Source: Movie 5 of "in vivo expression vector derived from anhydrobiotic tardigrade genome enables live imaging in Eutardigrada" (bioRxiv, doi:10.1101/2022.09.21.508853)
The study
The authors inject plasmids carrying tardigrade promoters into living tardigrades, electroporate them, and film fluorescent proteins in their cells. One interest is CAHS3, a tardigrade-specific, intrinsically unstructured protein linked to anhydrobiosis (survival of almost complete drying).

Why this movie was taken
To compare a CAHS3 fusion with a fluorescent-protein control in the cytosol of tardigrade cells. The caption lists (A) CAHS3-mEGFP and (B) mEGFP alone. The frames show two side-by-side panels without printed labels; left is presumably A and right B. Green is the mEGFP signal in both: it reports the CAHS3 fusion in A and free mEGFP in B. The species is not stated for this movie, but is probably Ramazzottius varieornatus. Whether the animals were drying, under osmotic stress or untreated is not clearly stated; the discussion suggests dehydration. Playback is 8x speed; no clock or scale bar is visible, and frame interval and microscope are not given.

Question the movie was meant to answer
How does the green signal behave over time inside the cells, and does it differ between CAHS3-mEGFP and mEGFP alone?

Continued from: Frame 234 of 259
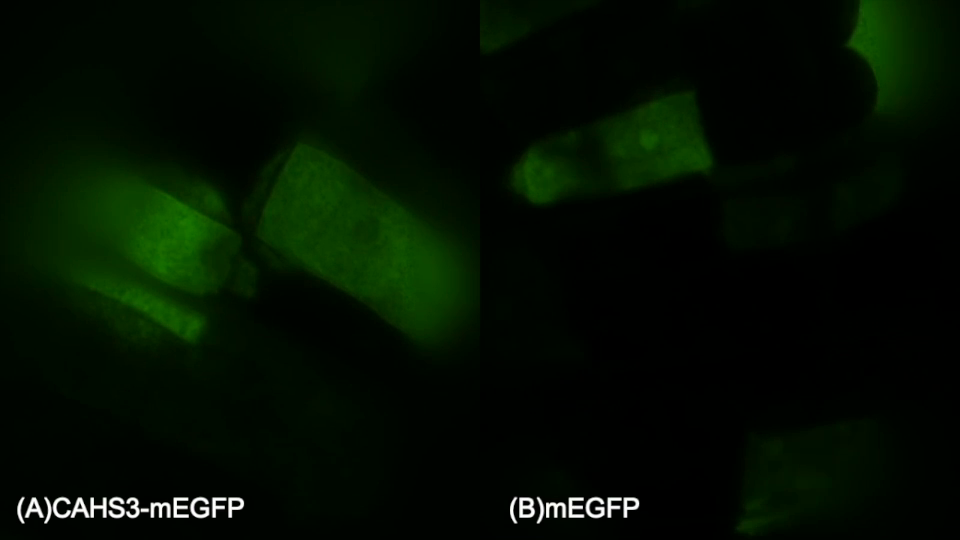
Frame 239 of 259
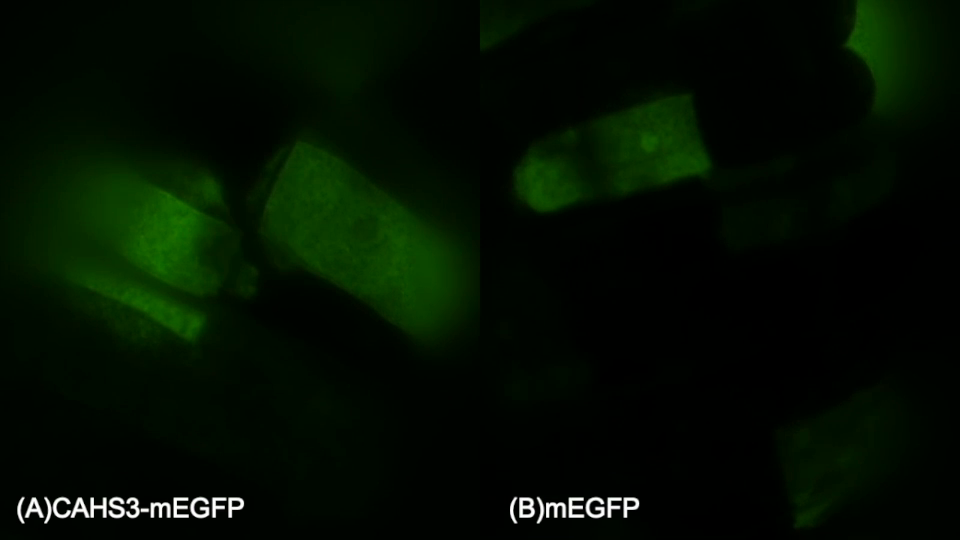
The mEGFP animal's body wall reverses its bend, and the main cell partly regains the width it had just lost. Its stepped, tapered tip becomes broader and more rounded in a smooth, continuous movement. The striped cell turns around at the same moment and swings steadily away, showing slightly less of its face. Two separated cells reversing together points to one movement of the body wall. The recovery within a few frames weakens the modest drying I left open, because rehydration would probably be slower and would not be tied to a neighbour's swing. The dark band stays broad, tiny specks reappear on the edge beside it, and the nucleus remains brighter than the dispersed mEGFP around it.

The CAHS3-mEGFP animal moves much less. The neighbour's rounded dark patch softens into a wider shadow across its end while the marginal flaps persist, as a slightly relaxing crease would look. The other cell's nucleus remains faintly dark, and CAHS3 still forms no distinct filaments.

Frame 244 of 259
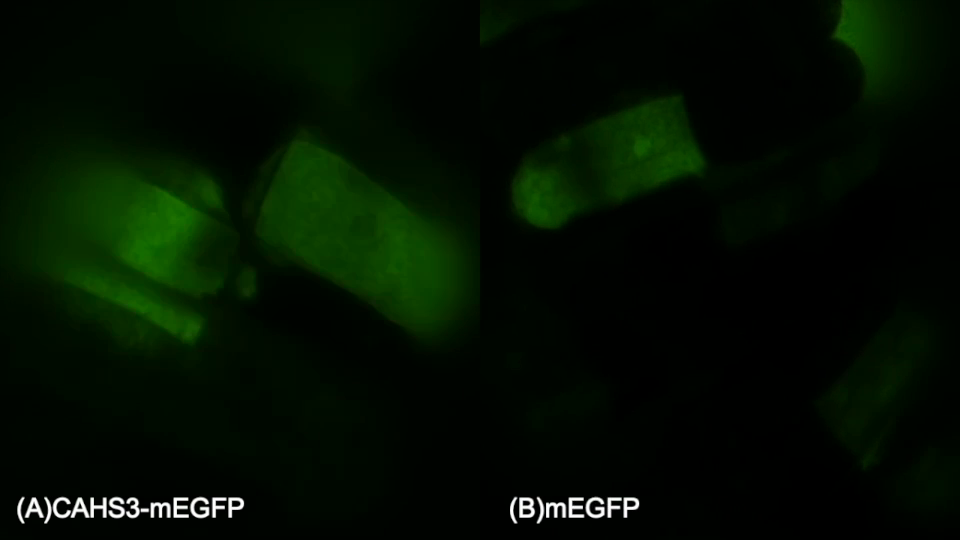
The mEGFP animal's body wall keeps unbending, and its cells respond at different rates. The striped cell swings away faster than before and turns more edge-on, while the main cell's far end broadens and rounds out only slowly, again tying cell outline to posture. The earlier tapering has therefore largely reversed, leaving little support for drying in this cell. The dark band persists, and the nucleus stays brighter than the dispersed mEGFP around it.

The CAHS3-mEGFP cells barely change shape. Both cells and their margins dim together by more than a quarter for a few frames and then recover in a single frame, so this probably reflects illumination or exposure rather than protein loss. The first cell's nucleus keeps the same modest contrast throughout. The cytoplasm looks smoother at this frame, but only as the brightness jumps back, so the smoothness is probably an image-encoding effect and says nothing about whether CAHS3 is assembling. The shadow across the neighbour's end persists, and one small flap now looks more compact, probably cytoplasm turning at the crease rather than a condensate.

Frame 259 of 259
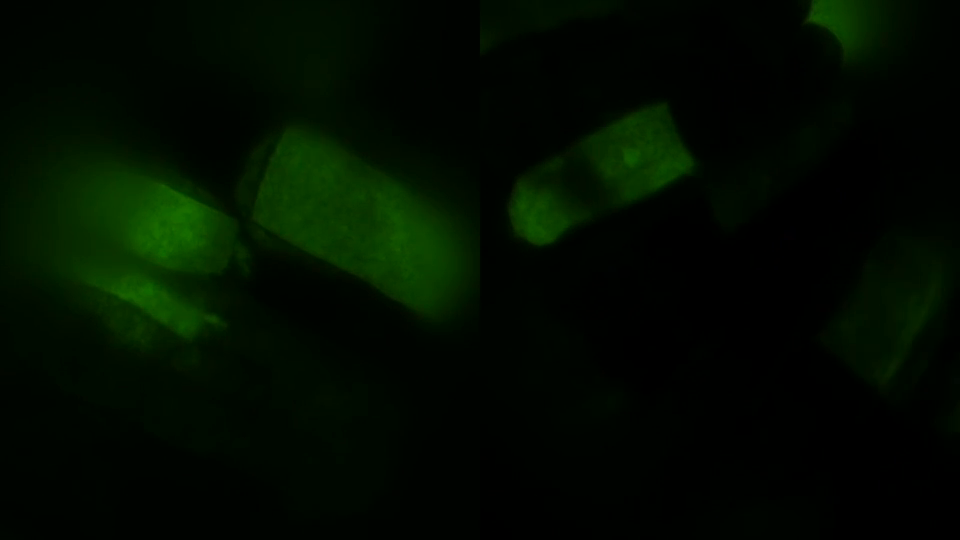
The CAHS3-mEGFP animal's body wall refolds once more, and the fusion ends the movie still dispersed. The neighbour's end loses its shadow and narrows as one marginal flap disappears, while the strip along its other border grows a short spur. The small compact flap thins to a faint wisp, supporting cytoplasm turned at a crease over a condensate. The first cell's nucleus, already faint, is hard to pick out by the end, as in earlier depth shifts.

In the mEGFP animal, the main cell finishes broadening, then narrows as its band darkens. The striped cell first turns still more edge-on, then in the last few frames quickly swings its broad face back into view, again linking cell outline to posture. The main nucleus stays bright.

Across this movie, the clearest protein difference is nuclear: CAHS3-mEGFP is largely kept out of presumed nuclei in two cells, whereas free mEGFP is brighter in presumed nuclei than in the cytosol of four. Nothing here reports the cause; size may contribute, but in human cells CAHS3-GFP is also cytosolic while other CAHS-GFP fusions enter nuclei (PMC9592077). CAHS3 forms no convincing filaments, perhaps because these cells lost too little water, although fine assemblies could escape this resolution.

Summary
Flat, probably epidermal tardigrade cells express proteins that stay within the cells making them. Free mEGFP spreads through the cytosol and enters presumed nuclei, while CAHS3-mEGFP spreads through the cytosol and is largely excluded from them. No clock is shown, so I give frames. At frame 1 both proteins were dispersed; two mEGFP cells already held a bright nucleus and one CAHS3 cell a faintly dark one, which was darkest at frame 42. A second CAHS3 cell showed a dark body by frame 77, and a third and fourth mEGFP cell showed bright spots by frames 68 and 99. Meanwhile the body walls bent and folded. The main mEGFP cell narrowed around frames 116, 178 and 233 and recovered within tens of frames or fewer, and the CAHS3 tissue refolded around frames 58–68 and 225–229. Dark bands came and went with these movements, so posture explains cell outlines better than steady water loss. CAHS3 mottling never strengthened lastingly: in one cell it weakened slightly through the movie, and in its neighbour it rose and fell, probably with depth and tilt. At frame 259 both proteins remained dispersed.

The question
The movie answers this partly. Both signals stay mostly diffuse in the cytosol throughout, and neither shows convincing filaments or condensates (compare frames 1, 111 and 259). The clear difference is nuclear: the CAHS3 fusion surrounds dark presumed nuclei, about 25–35% dimmer than the cytosol at their clearest (frames 42, 77 and 201), whereas free mEGFP makes presumed nuclei about 25–45% brighter than the cytosol in four cells (for example frames 1, 68, 130 and 201). The CAHS3 nuclei lose contrast at other times (frames 126 and 259), probably through depth change. Whether CAHS3 reorganises during drying stays open: the treatment is not stated, and movement and defocus could hide fine assemblies. Elsewhere, antibody staining showed CAHS3 filaments in desiccated tardigrades (PMC10691217), but free mEGFP in a drying tardigrade also looked mesh-like (PMC10691207), so a mesh alone would not settle it. Only a few cells per construct are visible.

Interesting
1. CAHS3-mEGFP stays out of presumed nuclei. The fusion may pass nuclear pores poorly, or may be held in the cytosol, confining any protection there. Size alone is doubtful, because in unstressed human cells CAHS3-GFP is cytosolic while CAHS8- and CAHS12-GFP enter nuclei (PMC9592077). I am fairly confident of the exclusion, but not of its cause. The dark bodies also look wider than the bright spots, at unstated magnifications, so their identity needs checking. A DNA stain, an inert fusion of matched size and a CAHS3 fusion with a nuclear-import signal would test this.

2. Dark bands and patches recur at similar places in the main mEGFP cell and the CAHS3 neighbour, changing with posture. They may mark muscle attachments or preferred fold lines where cytoplasm is thin; in another tardigrade, some attachment sites show as ridges or folds of the cuticle (PMC6837179). I am moderately confident of folding and unsure about muscle. Labelling actin and imaging in three dimensions, with and without muscle paralysis, would show.

3. Smaller rounded dim patches appear in the CAHS3 neighbour at frame 168. They could be pigmented vesicles, lipid droplets or other organelles excluding the fusion; the first two are plentiful in R. varieornatus epidermis (PMC11156355). My confidence is low, because they vanished with a depth shift. Lipid and organelle dyes in optical sections, with mEGFP as control, could identify them.

